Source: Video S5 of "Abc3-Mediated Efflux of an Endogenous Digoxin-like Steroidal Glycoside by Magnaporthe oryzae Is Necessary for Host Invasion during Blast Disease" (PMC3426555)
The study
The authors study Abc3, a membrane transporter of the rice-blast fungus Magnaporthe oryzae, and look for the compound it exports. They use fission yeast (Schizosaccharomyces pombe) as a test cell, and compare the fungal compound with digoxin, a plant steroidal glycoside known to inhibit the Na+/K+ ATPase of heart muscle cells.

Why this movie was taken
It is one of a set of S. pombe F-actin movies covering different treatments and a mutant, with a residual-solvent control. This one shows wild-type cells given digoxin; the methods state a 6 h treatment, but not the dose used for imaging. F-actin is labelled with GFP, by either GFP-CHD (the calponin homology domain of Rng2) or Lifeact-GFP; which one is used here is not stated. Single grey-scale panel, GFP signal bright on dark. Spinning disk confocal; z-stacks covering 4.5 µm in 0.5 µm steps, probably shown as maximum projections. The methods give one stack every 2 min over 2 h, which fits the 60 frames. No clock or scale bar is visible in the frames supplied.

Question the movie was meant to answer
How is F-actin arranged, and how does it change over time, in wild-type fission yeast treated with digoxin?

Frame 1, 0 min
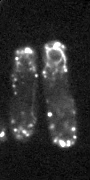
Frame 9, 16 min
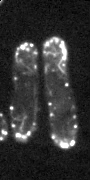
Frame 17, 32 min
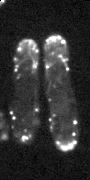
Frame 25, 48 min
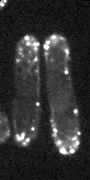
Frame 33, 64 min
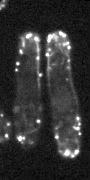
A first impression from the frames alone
Already long cells keep extending at both tips for two hours without a medial ring. Seen: both cells lengthen by at least a quarter, the left more than the right, and no sampled time shows a persistent medial ring or septum. The right cell keeps one mid-cell haze, which could be one undivided nucleus. Known: wild-type fission yeast normally enters mitosis near a set length, and the notes say the solvent-control cells build rings at clearly shorter relative length. Inference: digoxin, or the stress it causes, may uncouple growth from mitotic entry (Wee1/Cdc25, Sty1) while sparing tip growth. Background describes a cardiac-pump inhibitor and gives no reason for a size-control effect. Two cells only, and cell-cycle stage at drug addition is unknown.

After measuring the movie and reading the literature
Digoxin-treated yeast keep growing without dividing
Two of two fully visible digoxin-treated fission yeast cells lengthened by a quarter to a third over two hours without building a division ring, as the authors themselves report; why they fail to divide cannot be told from this movie.

Why these cells do not divide cannot be tested here: the movie has no nuclear or spindle-pole marker, no population and no mutants. The Wee1, Cdc25 or Sty1 idea is therefore untested, and so is digoxin as the cause beyond one solvent movie.

What is seen is solid. Wild-type fission yeast grows at its tips, stops at a set length and builds an actin ring (established knowledge). Here 2 of 2 fully visible digoxin-treated cells grow from 102 to 137 px and from 118 to 148 px at nearly constant width, advancing at both ends. Through frame 56 the central third holds 3-5% of the bright actin. In 2 of 2 solvent cells the same measure, realigned in each frame, climbs from about a tenth to over nine tenths, and length stays flat at about 90-94 and 100-104 px. The digoxin cells end about 1.3-1.5 times longer. At the start the left one matches the longer solvent cell, so 'already long' is weak for it. One ATS-treated cell also elongates without a ring. The calcium and tef2-deletion cells are too short to inform.

Delay before mitosis is the likeliest reading. The right cell shows a single mid-cell haze in all six time blocks and never two, as an undivided nucleus would (inference). The left cell's haze is unreadable, so this rests on one cell. Earlier failed cytokinesis during the unfilmed hours remains possible.

The last four frames are ambiguous. Mid-cell actin share peaks at the end in both cells, tips dim and growth slows, somewhat like solvent cells before ring formation. But after dividing by cytoplasmic signal the left cell is not exceptional, and the right stands out in only two frames. Stress-induced loss of polarity or variation would do. The ATS movie does not clearly repeat it.

The main finding is already in the source paper. It states that the majority of ATS- or digoxin-treated cells had deferred ring assembly and constriction, delayed or failed cytokinesis, became elongated, and kept growing. Its Fig 5B shows this right cell at ten-minute steps, matching frames 1 to 56. Text S1 could not be read. What is left as new is the measured lengths and rates for two cells and a faint late change. Longer filming with nuclear and spindle-pole markers, and division lengths across a population, would decide it.

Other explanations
1. Cytokinesis failed earlier, after mitosis, and the cells kept growing (the paper says 'delayed or failed cytokinesis'): about 20%. For: paper text; left-cell nuclei unreadable. Against: one haze in the right cell, no ring remnant seen.
2. Ordinary long G2 or variation between cells and batches, not digoxin: about 15%. For: n = 2, starting length overlaps solvent. Against: both end at least 1.3x above the solvent cells; the paper reports elongation in the majority of treated cells, without numbers.
3. Imaging or mounting stress: about 5%. Against: steady growth to frame 50, and solvent cells, presumably filmed alike, divide.
4. For frames 57-60 only: stress-induced loss of polarity (as Sty1 activation causes) or ordinary frame-to-frame variation. Together about 70%. For: broad side actin rather than a band; left cell not exceptional after normalisation. Against: central share is highest of the movie in both cells at the end and growth slows in both.

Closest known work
Nearest: PMC3426555 (source, opened): same phenotype, movie and cells. Left over as new: only the length and rate numbers, and a possible late change in the last four frames.
PMC4648557 (opened in passages): loss of Ssp1 kinase arrests G2/M through Srk1 and gives long cells, linking actin polarity to mitotic commitment; genetic, no digoxin.
PMC5068959 (opened in passages): low-dose latrunculin A delays mitotic entry via Clp1/Rad24 with rings continually repaired; here no ring.
PMC5106388 (opened in passages): Sty1 activation depolarises actin and disperses polarity proteins to cell sides; relevant to the last frames only.
PMC5862615 (not opened, abstract only): bufalin, a cardiac glycoside, delays mitotic entry in cancer cells; different organism.

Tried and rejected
First segmentation merged the two cells, replaced by a seeded split. Seeded lengths for S4 and S6 leaked or merged and are not used; the S4 window lengths are approximate. First solvent control used a fixed axis across a frame shift and was redone. ATS late actin: frame 48 has the highest side/cytoplasm ratio (2.0 of 48 frames), but its central share is unremarkable (0.29, earlier up to 0.63; noisy, neighbour nearby), so a repeat of the late change is not claimed. Drift and duplicate frames rejected as causes. Searches found no independent report of digoxin on fission yeast division.

